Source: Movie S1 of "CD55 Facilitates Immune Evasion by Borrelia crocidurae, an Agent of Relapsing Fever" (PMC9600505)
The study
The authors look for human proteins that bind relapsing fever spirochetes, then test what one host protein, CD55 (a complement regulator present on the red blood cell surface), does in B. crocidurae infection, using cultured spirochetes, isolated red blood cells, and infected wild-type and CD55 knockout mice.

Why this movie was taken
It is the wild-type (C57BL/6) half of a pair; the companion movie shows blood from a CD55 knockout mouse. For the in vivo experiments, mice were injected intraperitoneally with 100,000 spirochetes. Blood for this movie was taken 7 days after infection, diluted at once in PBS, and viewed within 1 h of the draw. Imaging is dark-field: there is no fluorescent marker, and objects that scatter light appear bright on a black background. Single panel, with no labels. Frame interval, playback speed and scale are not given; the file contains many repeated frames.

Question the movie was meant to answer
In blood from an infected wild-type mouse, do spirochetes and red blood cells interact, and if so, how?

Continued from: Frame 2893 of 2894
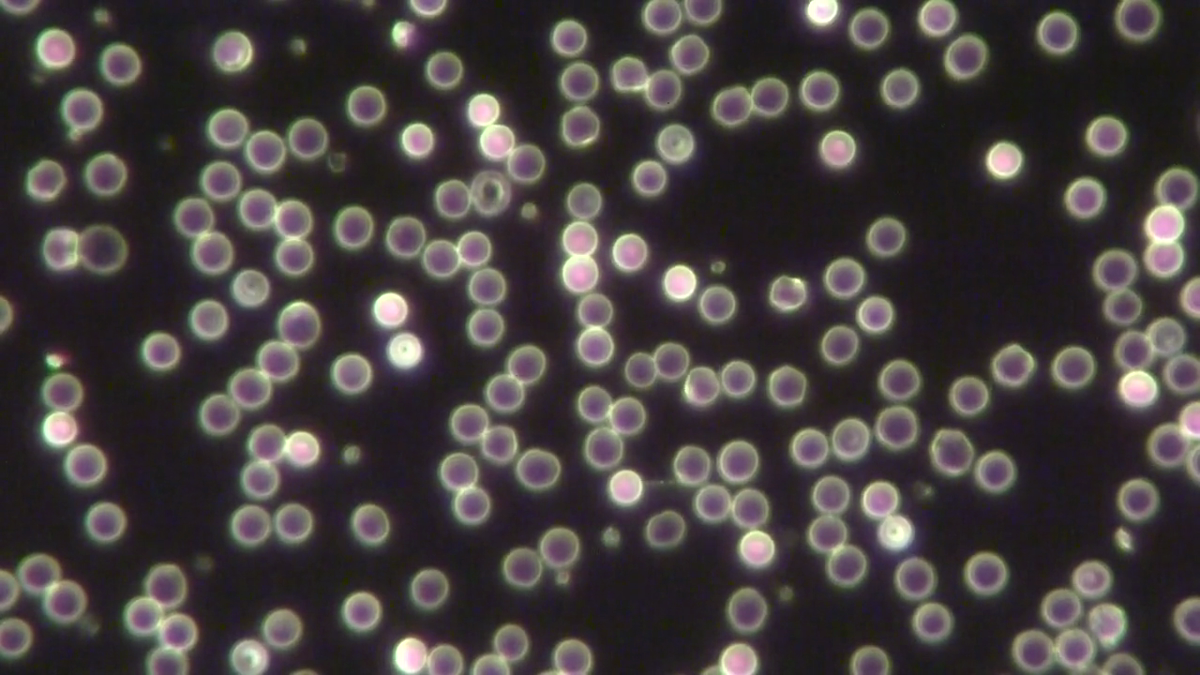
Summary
In diluted blood, red cells settle as flexible discs that thermal motion and weak flow jostle, so contacts form and break unless something binds them. A spirochete that adhered would stay with its red cell and, in other work, *B. crocidurae* makes red cells form rosettes [PMC5243832]. From frame 1 to 2893 most red cells made loose, reversible contacts and no rosette formed. One thin, beaded thread, probably a spirochete, bridged the gap between a strongly scattering red cell and the upper cell of a facing group throughout. In that group the middle cell slid further over its lower neighbour by frame 733, began to slip back by 1063, and only touched it by 1399. The bright cell drifted against a partner by 367, pivoted upward round it by 1399, then turned the other way through 1699 and 1987, broke free by 2305, and by 2671 had retreated from the facing group. Through all this the thread held its place beside the upper facing cell while the bright cell slid past its end, so it neither reeled the cells together nor carried one along. Real elapsed time is unknown because the frame interval is not given and many frames repeat.

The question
Partly. One filament lies against red cells for the whole movie (clearest in frames 1399–1699, 1987 and 2521–2893). Its evenly spaced beads, about a fifth of a red cell diameter apart, shift and fade within a few frames, as the turns of a live, wave-shaped spirochete could. The interaction then looks like a lasting contact bridging two red cells, steadier with the upper facing cell than with the bright cell, along which it seems to slip. Adhesion of the bacterium to the glass beside these cells could look similar, and a beaded membrane strand is less likely but not excluded. I saw no swimming, no rosettes and no clearly free spirochetes, although thin or defocused ones could be missed. In the knockout companion, a thin filament about three red cell diameters long lies across open fluid for much of the movie, some of it near or beside red cells. If the wild-type filament is as long, most of it is hidden against cells. With one filament compared in each field, this cannot show how common binding is or test CD55.

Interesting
1. The large granular cell keeps at least two of the same red cell neighbours from frame 1 to 2893, while other contacts turn over. It could be a leukocyte adhering to red cells, perhaps through complement or antibody on them, or simply a cell stuck to the glass. Low confidence. Test with leukocyte and C3 or IgG staining, and with gentle flow.

2. Several red cells scatter strongly throughout (frames 1–2893), so tilt alone is unlikely to explain them, and one of the two cells touched by the thread is among them. They may be rounder, spherocyte-like cells, perhaps from membrane loss during infection. Moderate confidence that they differ persistently, low on cause. Test with focal stacks, osmotic fragility and uninfected blood; count whether labelled spirochetes prefer them.

3. One unusually large red cell repeatedly meets the same folded-looking neighbour, ending with a straight shared edge (2893). Its size could mark a reticulocyte released after red cell loss, and the contact could be adhesive or mere overlap. Low confidence. Test with reticulocyte staining, counts and micropipette separation.

